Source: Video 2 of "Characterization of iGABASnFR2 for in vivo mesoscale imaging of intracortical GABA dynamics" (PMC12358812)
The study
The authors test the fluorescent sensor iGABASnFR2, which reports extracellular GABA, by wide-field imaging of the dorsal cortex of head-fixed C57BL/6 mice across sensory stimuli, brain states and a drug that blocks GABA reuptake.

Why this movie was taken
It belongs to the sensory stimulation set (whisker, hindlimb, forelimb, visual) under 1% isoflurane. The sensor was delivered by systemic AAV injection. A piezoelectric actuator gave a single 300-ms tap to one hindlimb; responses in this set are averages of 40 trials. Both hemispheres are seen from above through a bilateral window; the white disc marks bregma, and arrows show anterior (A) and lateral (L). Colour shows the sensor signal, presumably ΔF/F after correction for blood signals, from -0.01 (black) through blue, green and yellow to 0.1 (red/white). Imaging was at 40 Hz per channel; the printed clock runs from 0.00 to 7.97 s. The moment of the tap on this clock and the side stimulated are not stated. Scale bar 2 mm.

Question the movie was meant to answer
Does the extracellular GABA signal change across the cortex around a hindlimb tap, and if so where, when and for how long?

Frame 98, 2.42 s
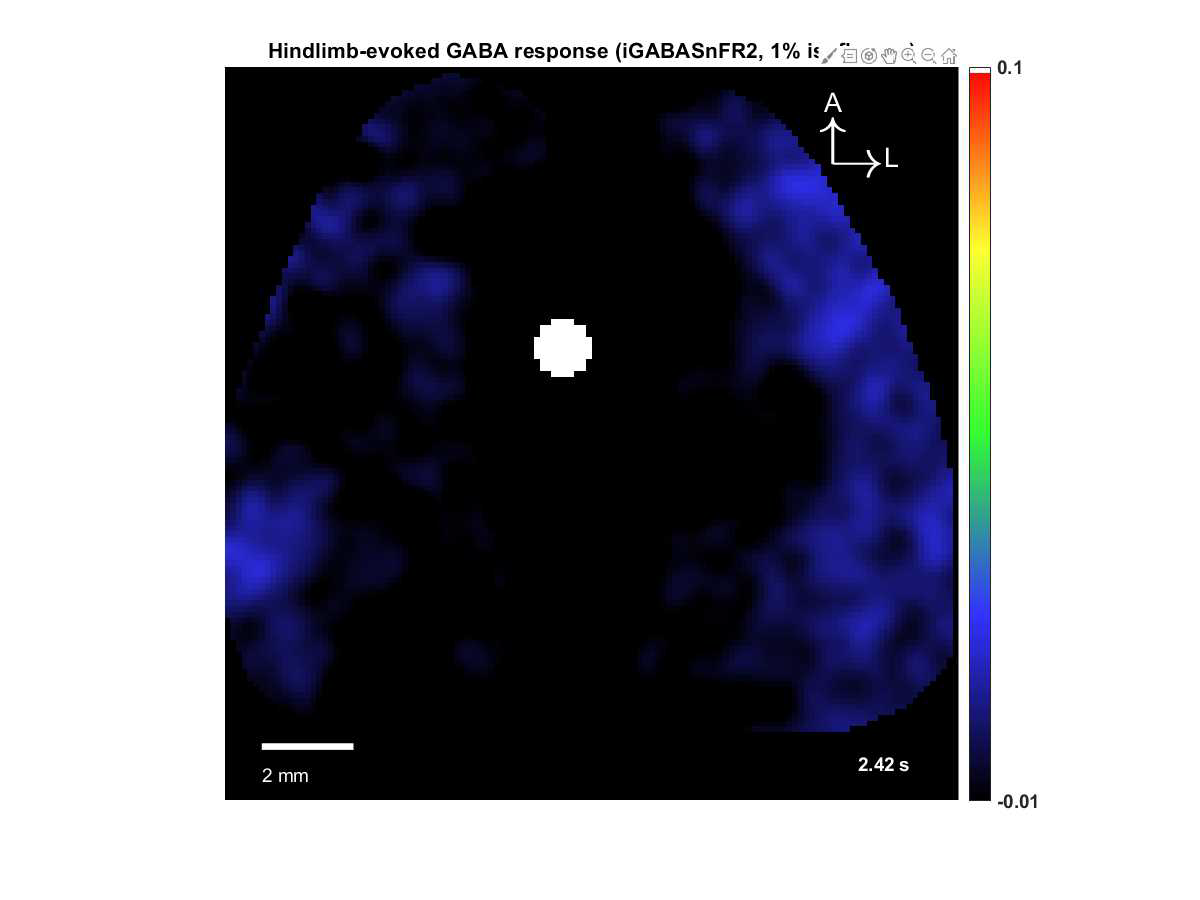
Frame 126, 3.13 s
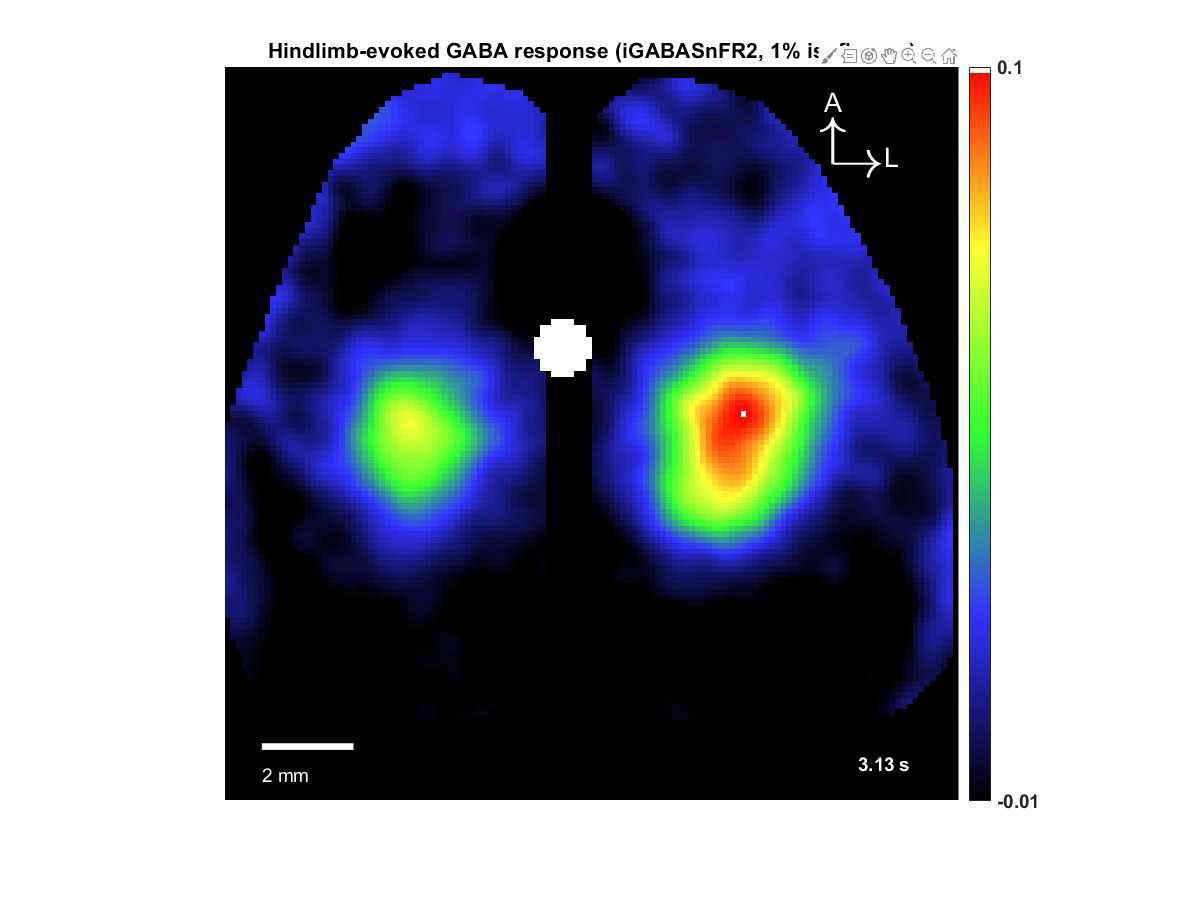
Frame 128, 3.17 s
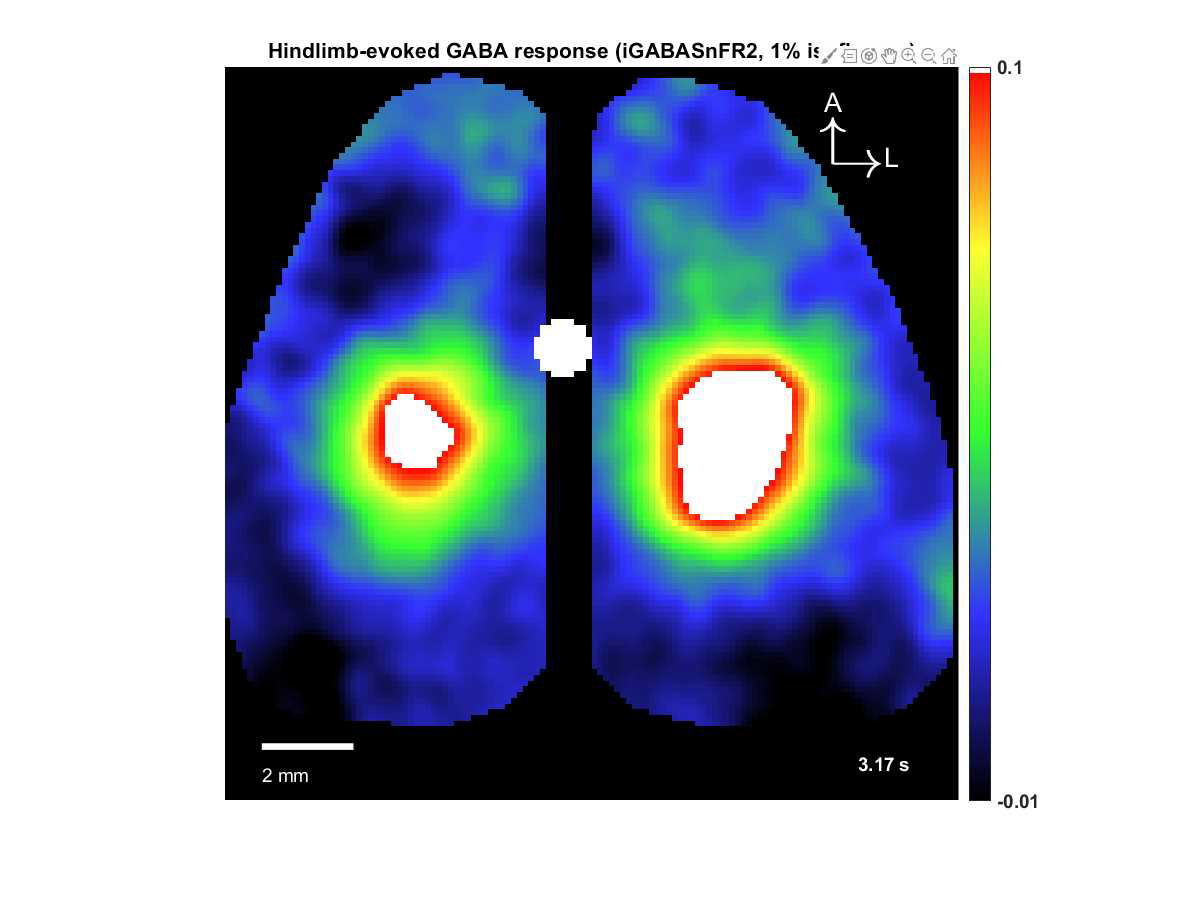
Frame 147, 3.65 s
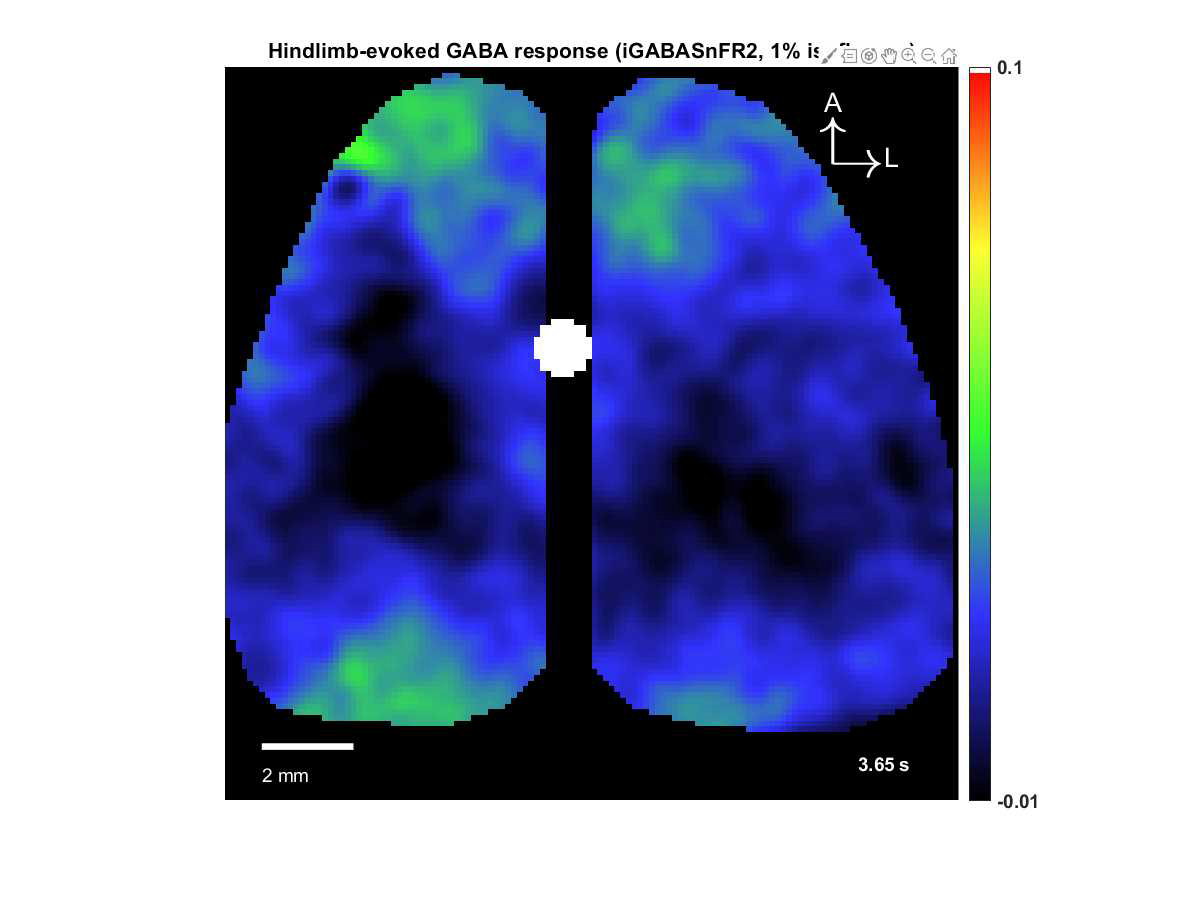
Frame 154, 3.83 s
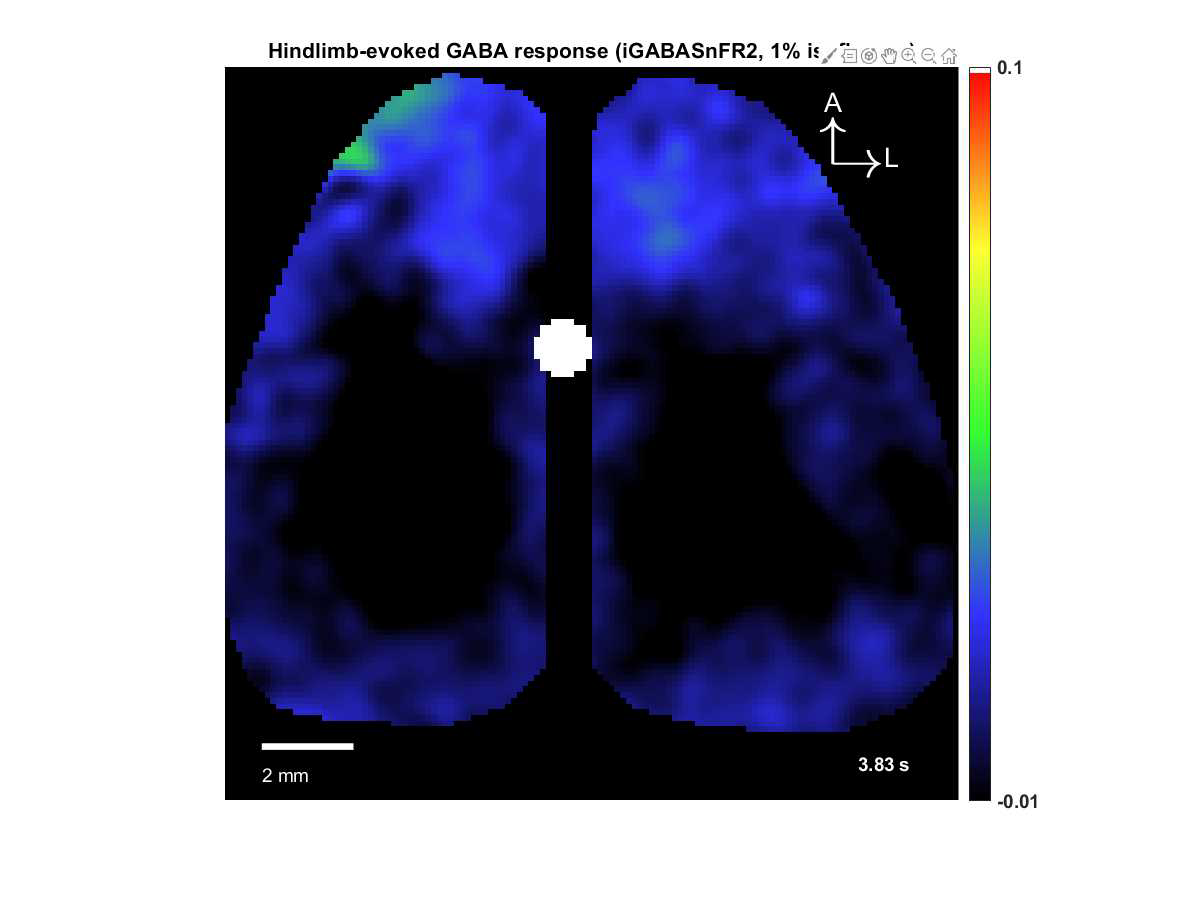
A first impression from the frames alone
The response map turns inside out: the foci become the lowest areas while distant cortex still holds signal. Seen: the hindlimb foci are the maxima at 3.40 s. By 3.63-3.65 s the left focus is below the floor and the right near it, while frontal cortex on both sides and the left posterior pole keep about 0.03-0.05. The left site is the lower one although its response began later. Inference: strong recruitment may leave the driven circuit in a local down state, or exhaust interneuron release, while the later wave still sustains release elsewhere. Higher transporter activity at the foci would speed return to baseline but should not by itself take it lower. A filter undershoot proportional to the preceding peak gives the same inversion.

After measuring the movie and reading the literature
GABA signal dips where limb cortex just responded
In averaged recordings that appear to come from one anaesthetised mouse, about half a second after a hindlimb tap the GABA sensor signal in limb-sensing cortex falls below that of front and back cortex, and limb cortex also goes dark after forelimb and whisker taps; whether GABA itself falls is untested.

The tests that would settle the cause could not be run: unfiltered data, a wider scale, a fine-scale GABA-insensitive control, spike recordings and further animals are missing. What follows is what the pixels show, then inference.

A hindlimb tap at 3.0-3.3 s lights up limb cortex on both sides. The reported inversion is real. At 3.63 s the left focus is at -0.005 and then sinks below the scale; the right is at 0.006, while frontal cortex holds 0.03 and the left posterior pole 0.04. Being below the floor is common before the tap; the contrast with surrounding cortex is not: -0.041 on the left against a pre-stimulus minimum of -0.013, for 12 frames. The left side starts later and falls sooner. On the right, the lowest tissue lies behind or lateral to the focus. Across the two limb movies the dark area sits at or near the driven focus in 3 of 4 hemispheres.

Limb cortex dips below its surroundings in 3 of 3 somatosensory movies, only marginally in forelimb right. The forelimb movie, with a lower floor, shows foci reaching -0.04 and mostly recovering by 4.0 s. After whisker stimulation two holes open in limb cortex from 3.33 s, although it had responded weakly (0.03) and right barrel cortex (0.1) was still positive. The visual focus does not invert early. Within the limb movies depth does follow peak, as a filter would give, and a steep causal filter could match the forelimb depth. The whisker movie and the quick forelimb recovery argue against filtering alone, and against exhaustion by strong drive.

I favour a stimulus-locked suppressed phase of anaesthetised limb cortex (about 50%), by analogy with voltage imaging in sedated mice and slow-wave refractoriness. The chief rival is residual blood signal (about 27%): changes are hundredths of a percent, and the control sensor also dips near 0.7 s after hindlimb taps, diffusely, on a scale too coarse to exclude a focal effect. A fixed zone shared by all touch stimuli is weaker than it looks: dark areas overlap in 3 of 3 left but 1 of 3 right comparisons, with windows chosen after viewing.

The paper plots this without comment: dark limb zones in Fig. 2a, a negative forelimb mean in Fig. 2b. Its hindlimb group mean crosses zero later, so the timing here is not general. This is a new GABA case of known post-response suppression, if it is GABA at all, counted in apparently one mouse.

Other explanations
1) Filter undershoot proportional to peak as sole cause: about 0.08; as a contributor to depth about 0.5 (overlapping, not exclusive). Simulated 0.1-5 Hz bandpass of a 0.25 pulse undershoots by about 6% (2nd-order zero-phase), 21% (2nd-order causal) or 38% (4th-order causal). Filter order and phase are not given, and 38% would match the forelimb depth seen (<=-0.04 after 0.105), so depth alone does not exclude it. Against: in the whisker movie one filter cannot sink limb cortex (peak 0.03) while spending the larger barrel response positive; forelimb recovers within about 0.3 s but simulated undershoots last over 1 s; visual focus (>=0.2) has no early dip. A true test needs unfiltered data.
2) Residual or over-corrected blood signal (single green channel): about 0.27. For: changes are hundredths of a percent; the cpSFGFP hindlimb trace also dips to about -0.07% near 0.7 s and its map is bluer at 600-675 ms. Against: that dip looks diffuse, and whisker holes begin about 0.33 s after onset away from the main response. The control colour range (-0.5 to 0.9%) cannot exclude a focal 0.03% dip.
3) Faster clearance: about 0.03; slice data show slower decay with larger load.
4) Interneuron release exhaustion: about 0.05; left/right order and whisker movie speak against.
5) Residual spontaneous fluctuation in the 40-trial average: about 0.07; contrast exceeds pre-stimulus frames, but the margin is small in forelimb right.

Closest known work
Nearest, passages opened: PMC6086870, bilateral wide-field voltage imaging of whisker puffs. Same: under barbiturate the pyramidal response is depolarisation, repolarisation and rebound; light isoflurane gives consistent state effects. Differs: voltage, whisker only. Left as new: a GABA-sensor map with limb-cortex dip and retained frontal/posterior signal, in one mouse.
PMC9722264 (passages opened): isoflurane slow waves evoked by forepaw or light, travelling, refractory about 2 s; calcium/LFP, no GABA.
PMC6814845 (passages opened): VSD hindlimb mapping under isoflurane, bilateral; no undershoot found in passages read.
PMC8285666 (abstract only): whisker-evoked reduction in orofacial sensorimotor cortex of task-trained mice.
PMC12999171 (passages opened): iGABASnFR2 on-cell EC50 6.4 uM against extrasynaptic 0.2-2.5 uM; no such map found.
PMC13735383 (passages opened): clearance slows with load.

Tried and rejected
Depth tracks peak (peak versus f147-153 rank correlation): hindlimb L -0.63, R -0.27; forelimb L -0.61, R -0.68; whisker L -0.30, R -0.20; visual L 0.06, R 0.84. The limb movies alone are thus compatible with a peak-proportional undershoot; whisker and visual are not. Clipping at both ends prevents a real regression in the hindlimb movie.
Visual movie: limb-focus contrast also left its pre-stimulus range (L -0.039, R -0.038), but the posterior reference holds the visual response and 64-71% of the left hemisphere was at the floor, so this neither supports nor excludes a touch-specific effect.
Single-pixel peak finding failed on midline edges, replaced by masked top-150 pixels. 'Below floor' rejected as evidence. No repeated frames. Searches on iGluSnFR and GABA wide-field undershoot gave no direct match.

